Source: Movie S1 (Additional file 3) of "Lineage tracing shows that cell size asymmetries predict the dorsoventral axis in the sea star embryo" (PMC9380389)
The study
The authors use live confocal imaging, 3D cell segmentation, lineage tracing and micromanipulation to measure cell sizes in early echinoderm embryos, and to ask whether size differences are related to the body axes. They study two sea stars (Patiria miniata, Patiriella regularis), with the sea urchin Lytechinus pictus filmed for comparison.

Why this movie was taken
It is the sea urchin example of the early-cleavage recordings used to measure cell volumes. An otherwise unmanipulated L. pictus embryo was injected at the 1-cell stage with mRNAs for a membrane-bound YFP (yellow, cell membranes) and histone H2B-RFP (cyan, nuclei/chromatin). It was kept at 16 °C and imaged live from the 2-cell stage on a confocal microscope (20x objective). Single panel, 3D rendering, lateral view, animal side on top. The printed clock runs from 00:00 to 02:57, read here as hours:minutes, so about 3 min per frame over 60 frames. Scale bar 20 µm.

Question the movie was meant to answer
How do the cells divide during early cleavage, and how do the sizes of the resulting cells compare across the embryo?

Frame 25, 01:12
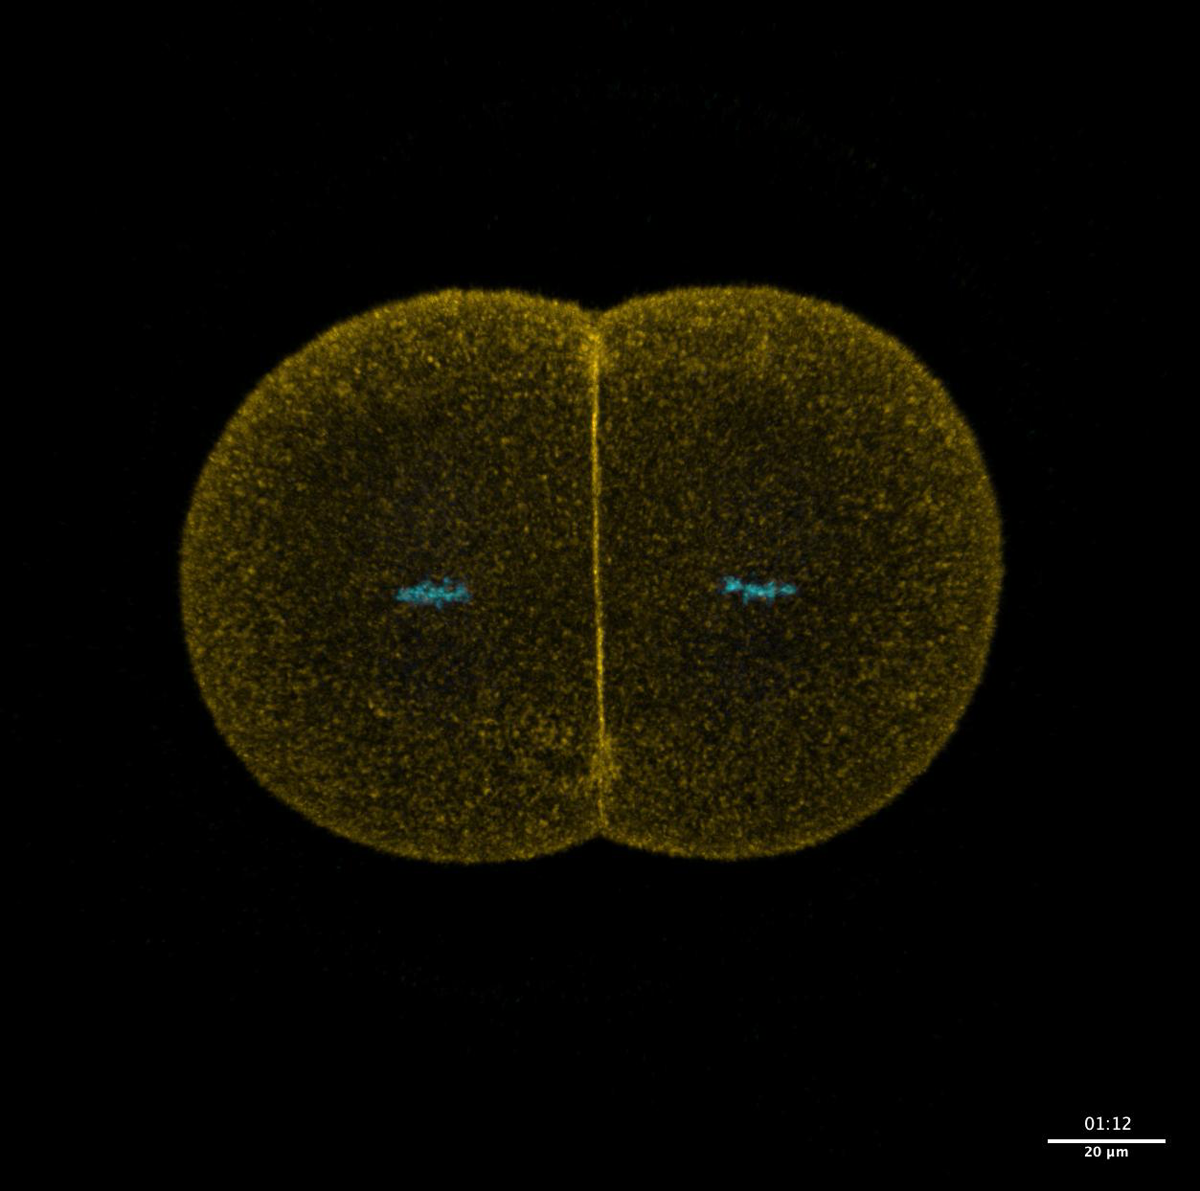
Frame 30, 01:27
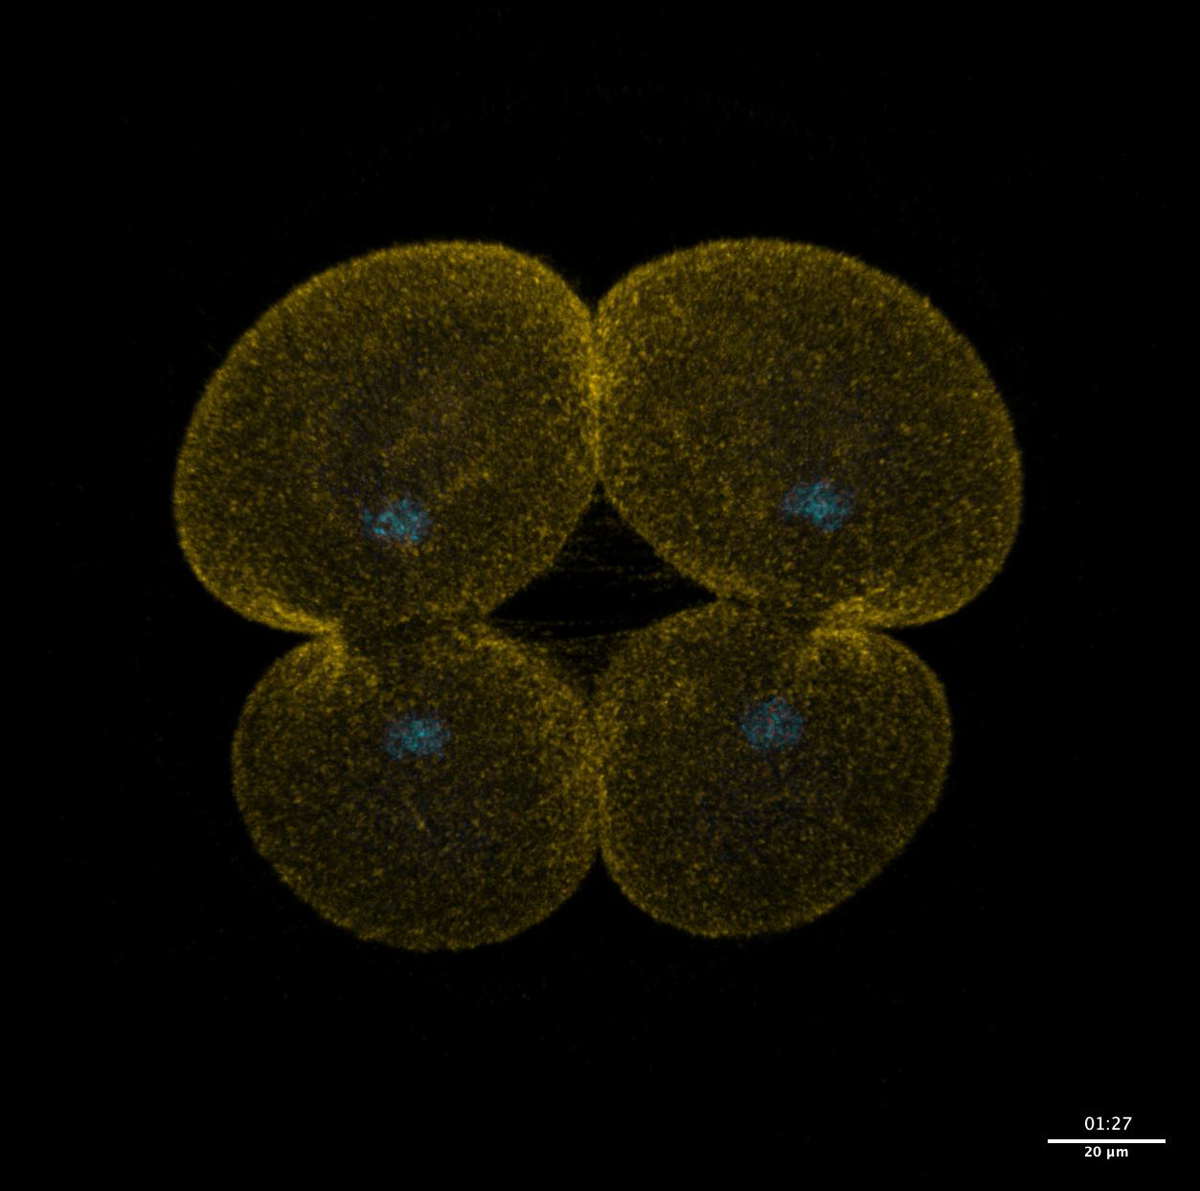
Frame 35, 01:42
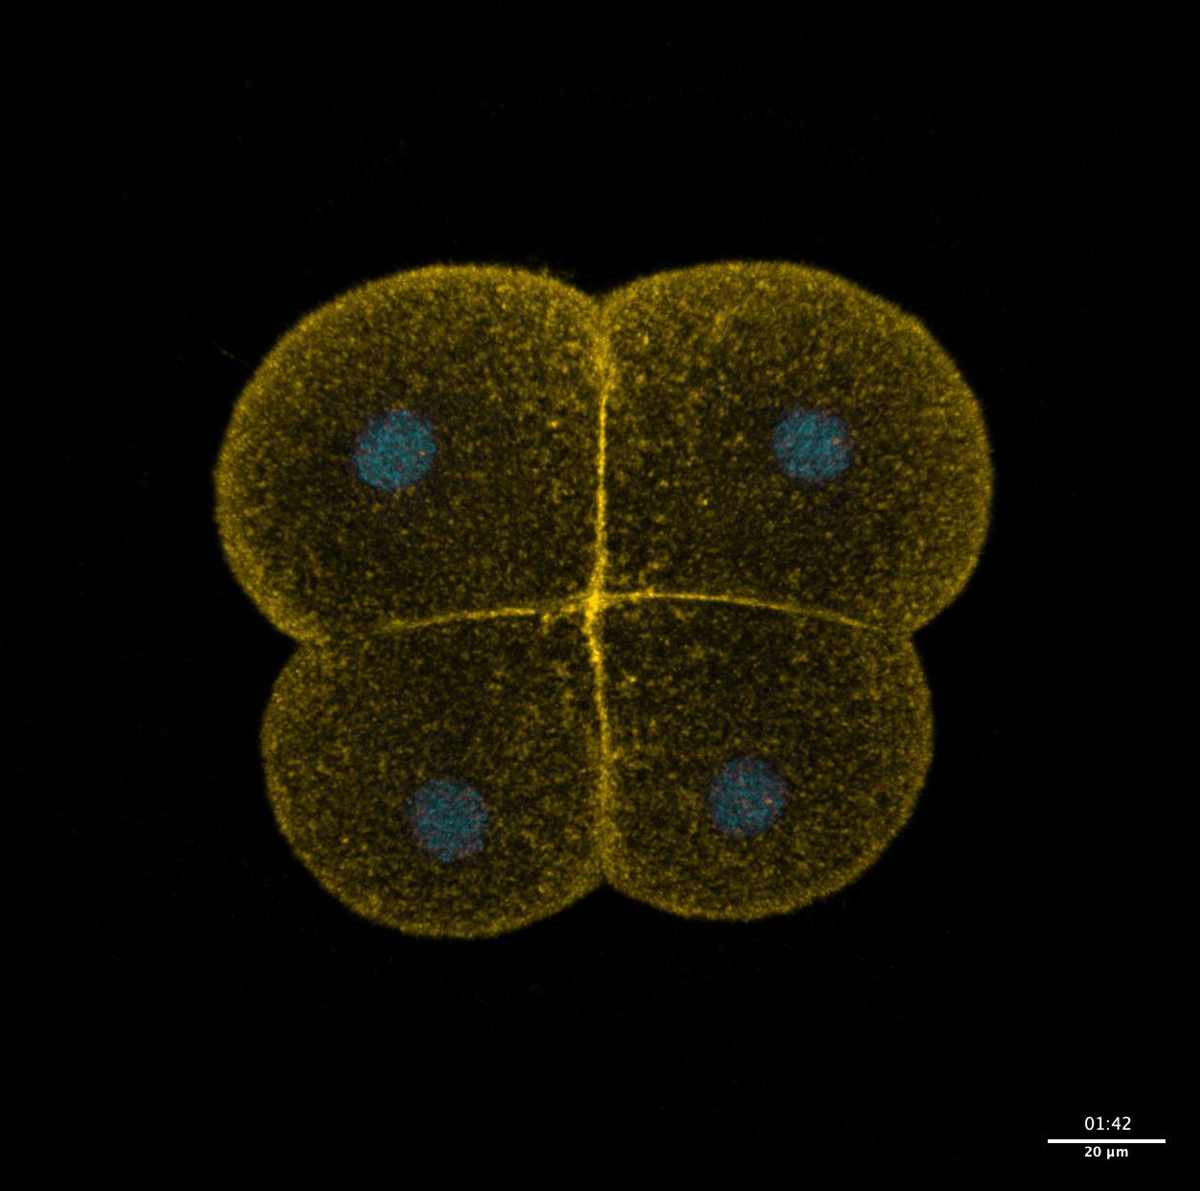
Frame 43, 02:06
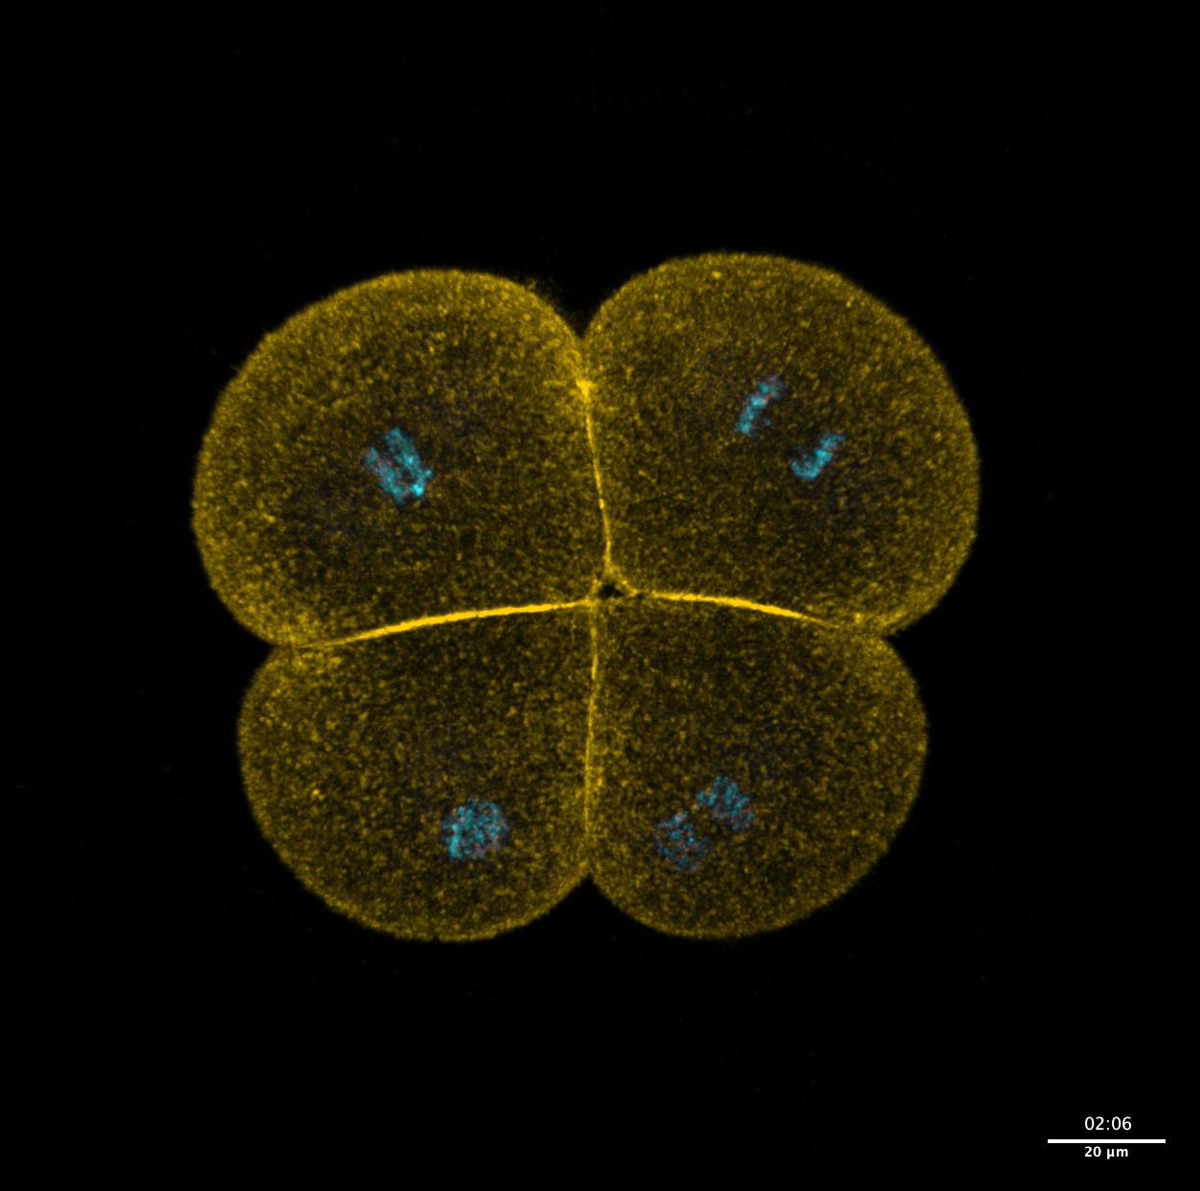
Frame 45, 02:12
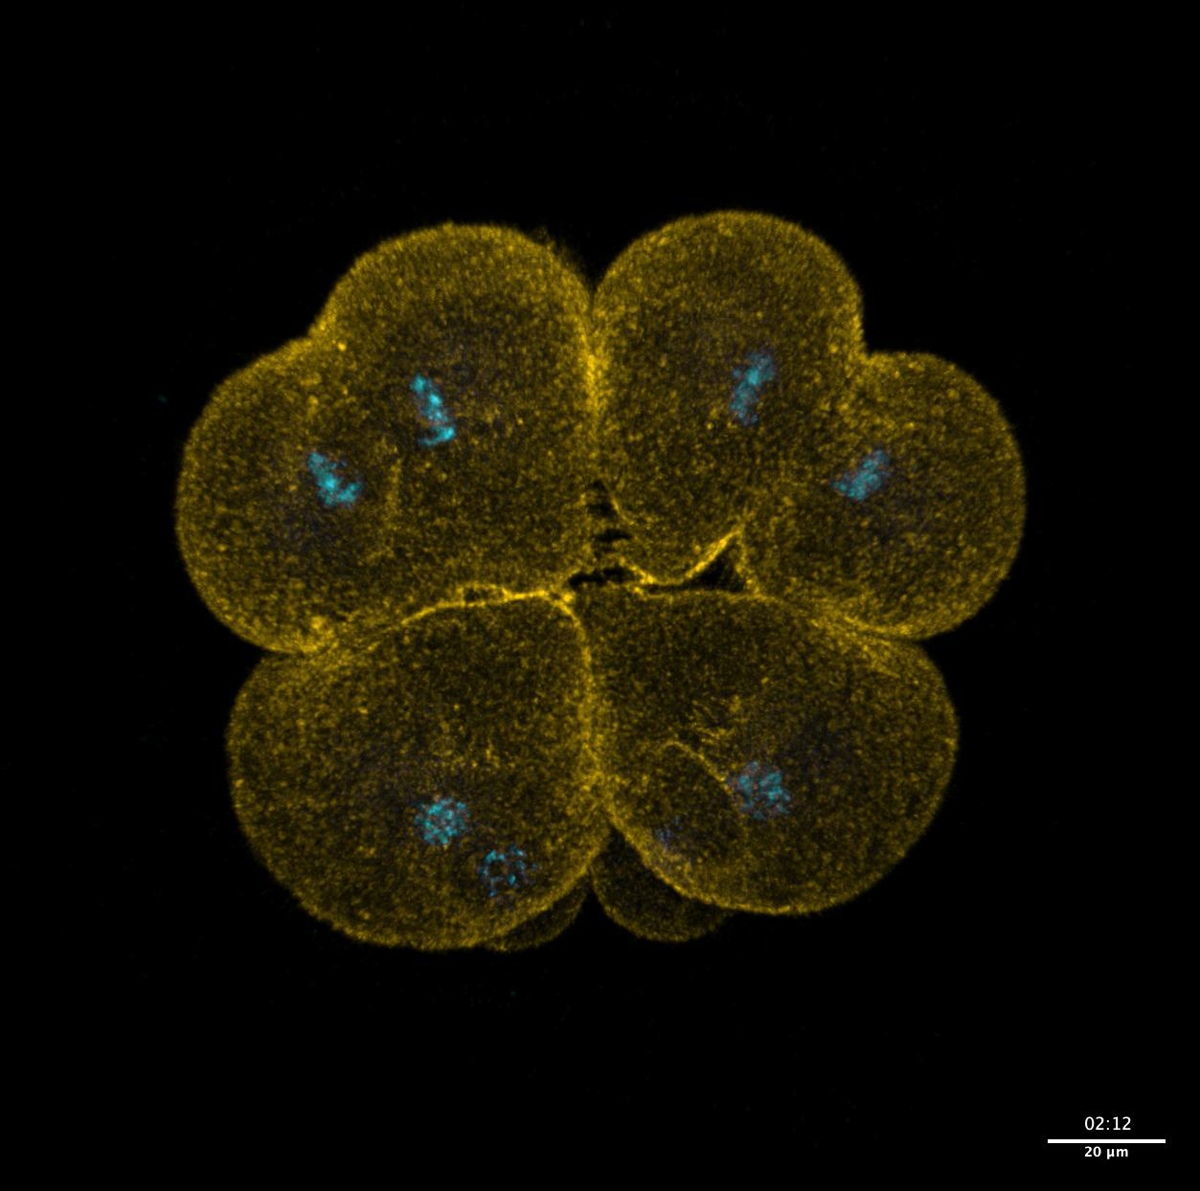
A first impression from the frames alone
Third cleavage leaves wider animal cells before micromeres form. Seen: equatorial furrows cut slightly vegetal of mid-height, and animal cells stay wider than vegetal cells (about 68 versus 58 µm at 01:42) in both visible halves. The difference persists after shapes relax, so rounding alone does not explain it. Established: third cleavage in sea urchins is usually described as roughly equal, with the striking inequality coming at fourth cleavage. Inference: a size bias along the animal-vegetal axis may already exist one cycle earlier, through a vegetally placed spindle. Camera tilt or different depths could exaggerate it.

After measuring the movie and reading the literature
Animal cells already bigger at eight-cell stage
In this one sea urchin embryo the third division leaves both visible upper (animal) cells roughly 1.4 times the volume of the lower (vegetal) ones, with the dividing chromosomes slightly below the middle beforehand; the paper's own volume plot shows the same size bias in pooled cells from several embryos, though the text I read does not mention it.

The cause is untested: no spindle was displaced, and only one L. pictus movie exists. What follows is one embryo, two visible animal-vegetal pairs, plus the paper's own plot.

Third cleavage separates animal from vegetal cells. The reader saw wider animal cells and proposed a vegetally placed spindle. The size difference is there in 2 of 2 pairs and 9 of 9 frames: at 01:42 animal cells are 66-67 µm wide and vegetal cells 57-59 µm, and projected area favours the animal tier by 1.24-1.30. Tilt does not explain it: in a model of eight equal cells the width ratio stays at 1.00 from 0 to 40 degrees, whereas the embryo shows 1.16 falling to 1.11; a true volume ratio of 1.4 predicts 1.12. Revolution volumes, 1.50 falling to 1.34, agree but are tilt-sensitive, and the decline shows that compaction affects apparent size. One P. miniata embryo gives the opposite sign, so the method does not favour the upper tier.

The spindle reading is partly supported. Metaphase plates sit at 0.53-0.54 of cell height in both cells, 3-4 µm vegetal of centre, before any furrow. Nuclei are central in the 2-cell stage, drift to 0.56 in 4-cell interphase, then partly recentre. Against a simple account, plate level predicts only about 1.17, and the midpoint moves further vegetal in anaphase, 4-6 µm. P. miniata plates lie at 0.43-0.46, matching its smaller animal cells, but that is one embryo.

The source paper already plots the size bias. Fig 1B, five L. pictus embryos by caption, puts animal mesh volumes above vegetal, with one vegetal point by eye in the animal range. Points are pooled, so per-embryo consistency is not shown, and about 25 per colour is more than five embryos should give. The 16-cell panel agrees, macromere plus micromere about 0.11 against two mesomeres about 0.15, as does the vegetal view in Fig S2. The passages I read do not state it and do not measure spindles.

The nearest other paper opened reports AGS reaching the vegetal cortex at this division, with knockdown leaving the cleavage unaffected. What is left is small: a vegetal nuclear drift and spindle offset one cycle before micromeres. Measuring plate level and tier volumes in the authors' existing stacks would settle whether they go together.

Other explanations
1) Tilt or projection (about 3%): width ratio is tilt-proof in a model of equal cells (1.00 at 0-40 degrees) yet 1.11-1.16 is observed; mesh volumes and the vegetal view in Fig S2 agree. For it: micromeres are partly hidden, so some tilt exists, and revolution ratios inflate with tilt (1.49 to 1.78 at 20 degrees). 2) Rounding or compaction (about 3% as sole cause): sign holds through interphase and metaphase, but the ratio drifts 1.50 to 1.34, so apparent size does depend on shape. 3) Threshold or brighter top (about 1%): no change over the threshold range. 4) Injection or imaging effect common to all embryos (about 5%): no uninjected control seen. 5) Furrow or anaphase displacement rather than initial spindle position (about 30% as the main cause): for, the plate accounts for only about 1.17, nuclei partly recentre by metaphase (0.56 to 0.53) and the midpoint shifts vegetally again in anaphase; against, plates are already off-centre. 6) Yolk/cytoplasm gradient or cell shape moving the spindle versus a cortical cue: not separable here.

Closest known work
Nearest: PMC9380389 (source, opened): same species, stage and 3D volumes in Fig 1B; left over are the sentence itself and the spindle offset. PMC6706577 (opened): AGS reaches the vegetal cortex at the 4-8-cell division in sea urchin; knockdown had no effect on that cleavage (maternal protein caveat); describes non-micromere divisions as symmetric; cites vegetal nuclear migration at the 8-cell stage, one cycle later than the drift here. PMC11666239 (opened): calls the horizontal division the first symmetry break and the 16-cell one the apparent unequal division; no 8-cell sizes found. PMC5133568 (opened): P. lividus volumes with types labelled from 32 cells; no 8-cell comparison found. PMC3827468 and PMC12413439, opened: no 8-cell sizes found. Older cleavage literature was out of reach, so absence in print is not established.

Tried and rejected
Seeded watershed leaked between cells and gave meaningless ratios, discarded; replaced by contact-line splitting, checked on overlays. In the P. miniata overlays the split line is rougher, so its single-cell widths are not used. Revolution volume found tilt-sensitive and demoted to support. P. regularis not measured. Fig 1B read by eye; individual points merge, so exact n and per-embryo pairing were not recovered. The mid-height control was earlier labelled 4-cell throughout; frames 2-9 are 2-cell. Ten searches found no paper stating the 8-cell size bias.

